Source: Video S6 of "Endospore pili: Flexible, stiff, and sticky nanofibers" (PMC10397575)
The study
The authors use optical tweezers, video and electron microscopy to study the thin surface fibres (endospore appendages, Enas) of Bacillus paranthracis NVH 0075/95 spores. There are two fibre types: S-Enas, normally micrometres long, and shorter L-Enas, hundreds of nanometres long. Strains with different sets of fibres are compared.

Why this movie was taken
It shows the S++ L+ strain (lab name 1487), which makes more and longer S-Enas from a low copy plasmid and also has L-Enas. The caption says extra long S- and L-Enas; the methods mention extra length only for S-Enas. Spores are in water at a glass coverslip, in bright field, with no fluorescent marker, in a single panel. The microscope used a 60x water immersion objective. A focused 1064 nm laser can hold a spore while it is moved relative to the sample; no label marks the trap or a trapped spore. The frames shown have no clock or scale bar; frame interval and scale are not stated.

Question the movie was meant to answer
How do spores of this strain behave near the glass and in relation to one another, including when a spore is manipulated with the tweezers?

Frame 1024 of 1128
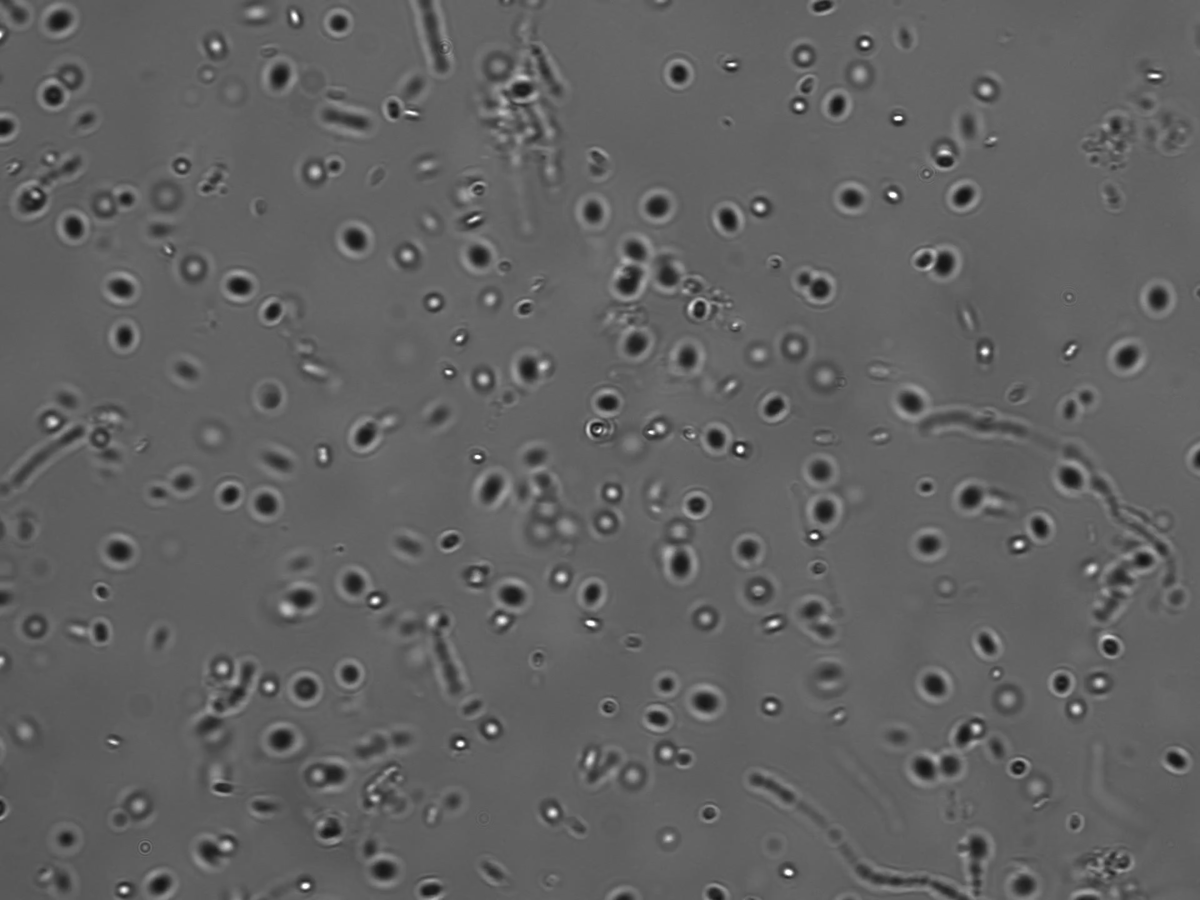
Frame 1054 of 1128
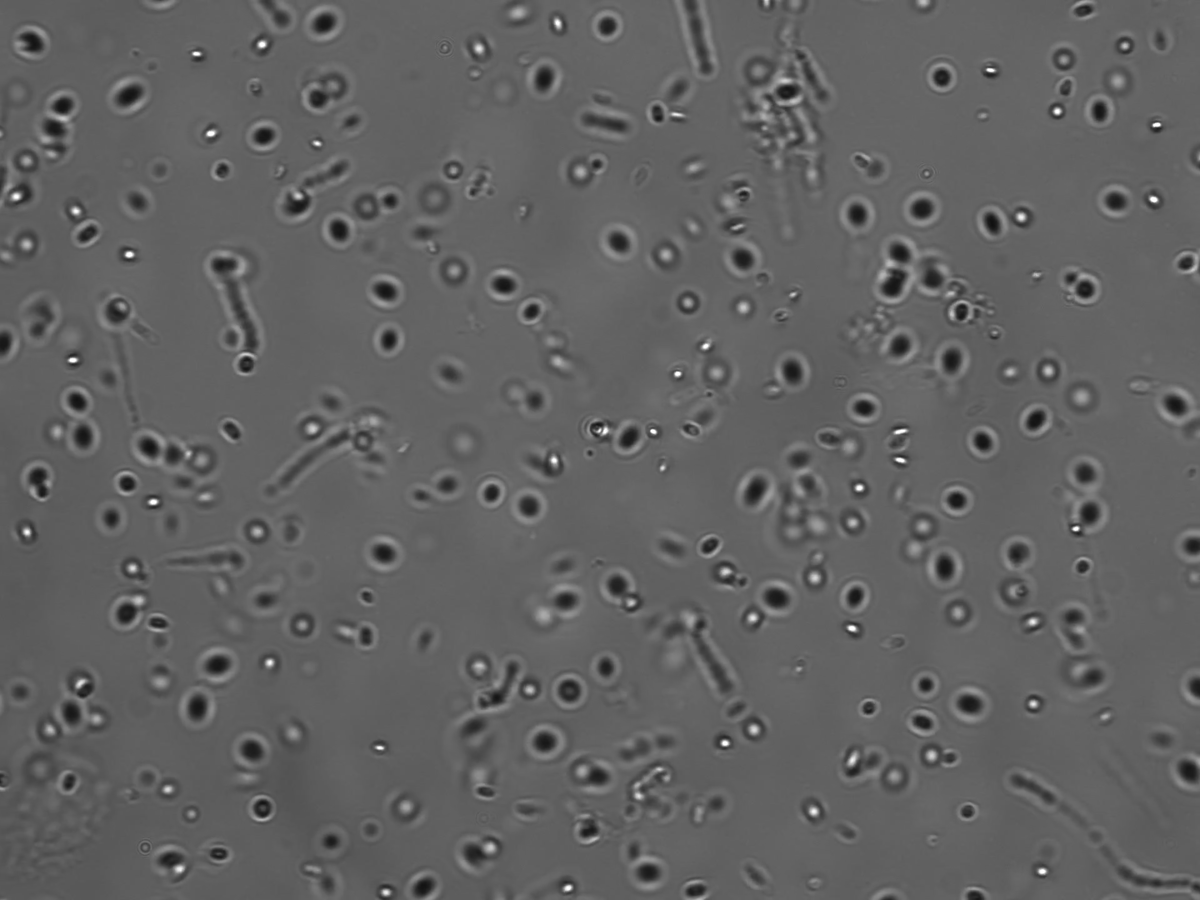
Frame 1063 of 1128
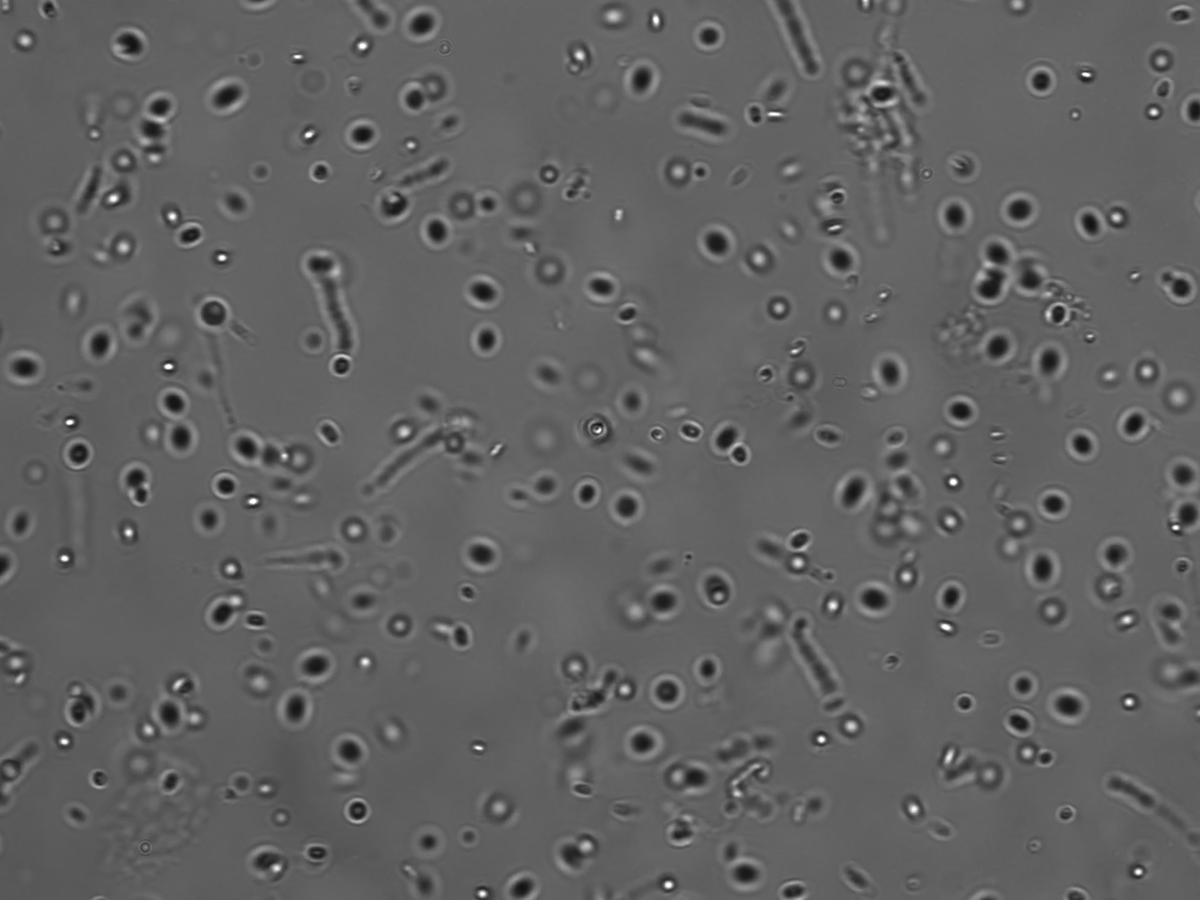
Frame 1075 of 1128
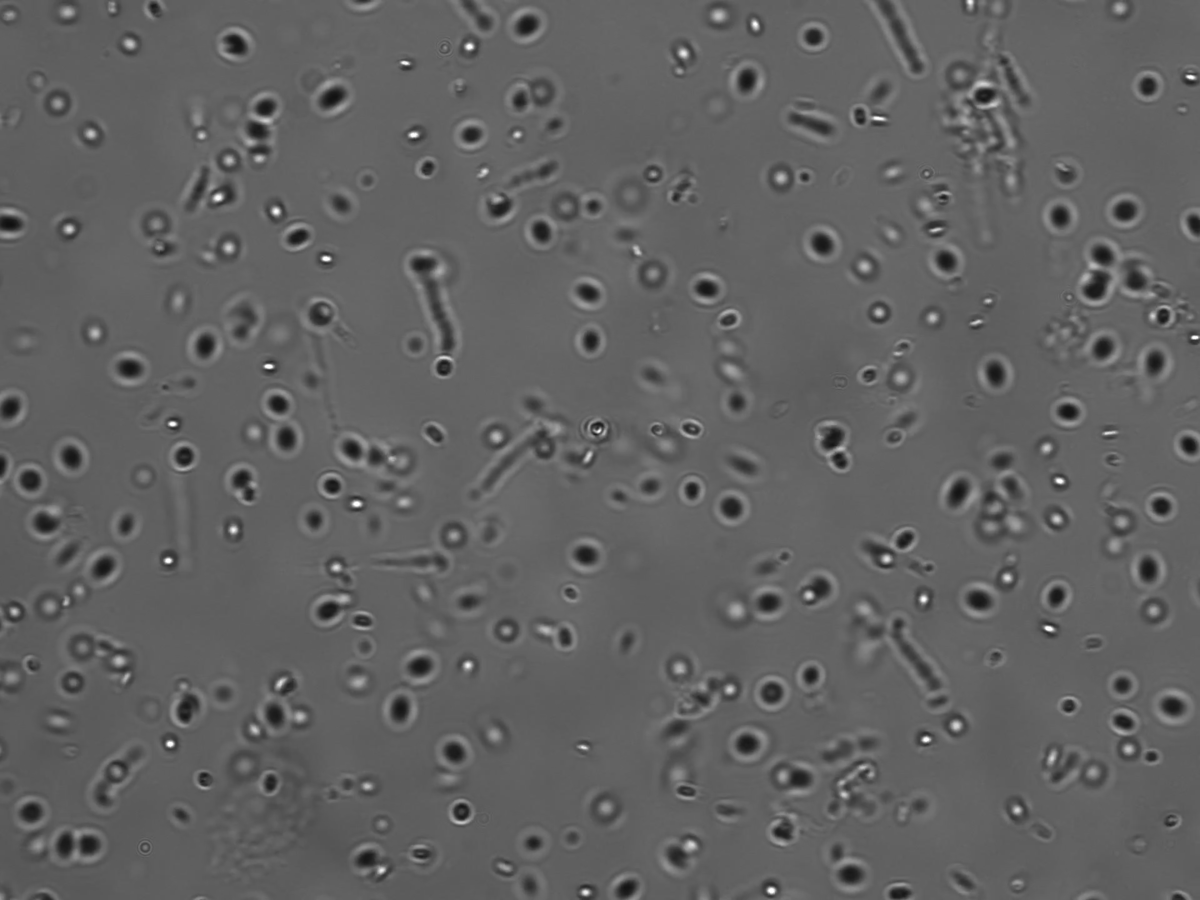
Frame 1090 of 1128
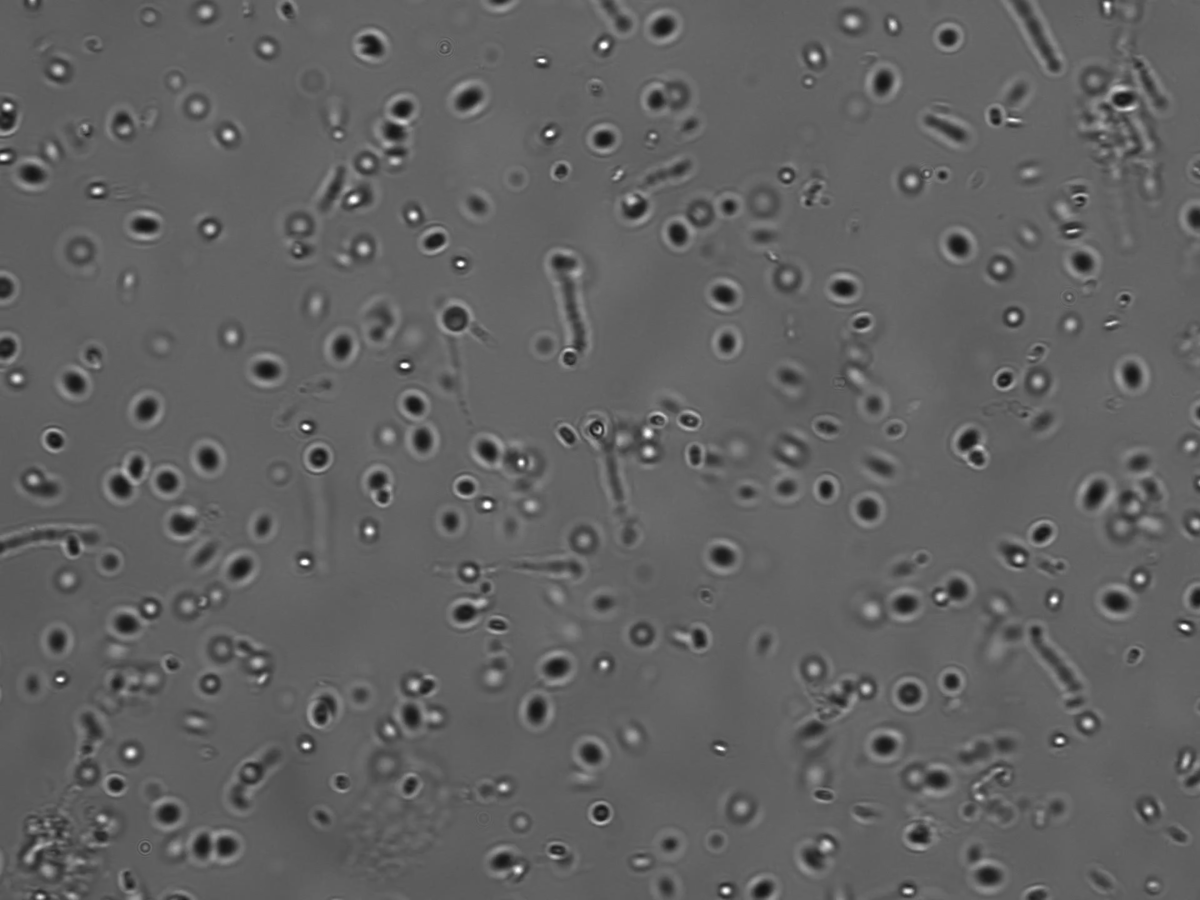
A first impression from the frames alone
The middle member leaves while bodies beyond it stay tethered. Seen: five bodies hold station downstream of the held spore. The third leaves at near free-spore speed at about frame 1037, just after another compact body reaches it. The two beyond it stay, and the departing pair passes them without carrying them off. Inference: the string cannot be a simple spore-to-spore chain through that third body. At least one long fibre must bypass it, or several fibres must be tangled together. If so, extra-long S-Enas build a branched or parallel network, which would tolerate the loss of a member.

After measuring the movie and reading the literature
A spore string survives losing a middle spore
In one event, a laser-held spore was towing a line of five others when the third broke away and drifted off freely, yet the two beyond it stayed, so their attachment did not need that spore's body.

This rests on one event, and the fibres themselves cannot be seen. No other movie repeats it (0 of 4 opened, two of them too crowded to test), and no strain control was usable.

Spores of this strain carry extra-long S-Ena fibres. When one spore is held by the laser and the stage moves, others trail behind like beads. Are the beads joined one to the next, or do they share a tangle?

The observation holds. Five bodies keep station downstream of the held spore while the scene moves about 9 px per frame. The third moves 9 px while the scene moves 270. Another compact body, itself slightly slowed, comes alongside at 1035-1037; by 1039 the third is moving at scene speed (191 px against 186 by 1059). The fourth and fifth stay, near x 828 and 895, to about 1113. The departing pair passes both. Each survivor is hidden for a frame or so by a passing dark body, so its identity there is inferred. They are not dirt or glass-bound: the glass moves, and both were seen arriving as a pair that slowed at about 961. The gap afterwards is as blank as open water.

So, in this string, the hold on the last two did not need the third spore's body. The last two were also slowed separately from the first three, which peeled off the trap cluster. Weaker support: the third sat 14-15 px off its neighbours' line at first, but this became noisy as the fourth drifted. Earlier, one body slips past a held member at 47% of stage speed without removing it.

Some measurements do not help or cut the other way. The third and fourth paid out in step, which also fits a link between them. The upstream pair did not recoil. The fifth was already creeping outward before the loss. The bypass would span about 13 um on an inferred scale, long but within Fig 3D.

The form of the link is untested. A fibre may bypass the third spore, or its fibres may have stayed tangled after its body came away. Both mean several strands. That contact caused the loss is suggested only.

The source paper reports pearl strings, tangled S-Enas and stepwise release of multiple connections, and its micrographs show multi-strand bundles. What is left as new is this single live case of a middle spore leaving while those beyond hold. I did not find it in the passages read there or in two other papers opened. It illustrates a tangle the authors already infer. Labelled fibres and a second trap would decide.

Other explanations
1. m3 left its fibres behind: m4 was linked to m3, but m3's fibres were already tangled with those of m2 and only its body came away. About 25%. For: m3 and m4 moved in step while paying out; bundled fibres pass between spores in Fig S6. Against: only the early sideways offset, which is weak. Also multi-strand; not separable in bright field.
2. Body-to-body chain through m3, with m4-m5 re-caught after the break. About 5%. Against: no run downstream at flow speed in kept frames 1037-1049, though m4 is hidden at 1037 and only every second frame was kept.
3. Unseen defocused or transparent body in the gap. About 3%; gap as blank as open water.
4. Optics, glass or stray light holding m4-m5. About 2%; they were caught from flow, drift and change focus while the glass moves.
Trigger: contact with P is suggested (P at 88% then 72% of scene speed just before, m3 creeping 740 to 746), but it is one coincidence, and a dark body passed m3 at 1025-1029 without removing it.

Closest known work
Nearest: PMC10397575 (source; opened in passages). Same: strain, strings, tangled S-Enas, several connections released one after another under load. Left as new: a single live case in which a middle spore leaves and the two beyond it hold. PMC5548916 (opened in passages): tweezers show dilute bacteria coupled by a fragile entangled polymer network; different material, no towed string. PMC12628813 (opened in passages): states S-ENAs give longer-range and L-ENAs close-range aggregation; no string mechanics in passages read. PMC8619143, PMC12921279, PMC11952670: abstract openings only. PMC11362473: could not be opened. Jonsmoen 2024 (Environ Microbiol) on spore-spore interactions: not found in the open collection, so unread.

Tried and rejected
Recoil test: m1 and m2 do not shift, not diagnostic. Outward shift of m4/m5 after loss: m5 was creeping before it, and a dark body touches both, so not used. Geometry test: offset 14-15 px at 1011-1021 but 6-17 px and noisy at 1027-1037 with m4 drifting; kept as weak only. Loss at 871-873 is of a distal member, so it does not test the claim; the nearer body changed focus and tilt at the same time, which shows members can be coupled. Loss at about 943-949 has no certain member beyond it. String at 287-379: no loss; members move back toward the trap as the stage slows, which supports tethering. Automatic tracking swapped m4 for the slider at 137-185 and jumped at 1035-1047; those frames were judged by eye.

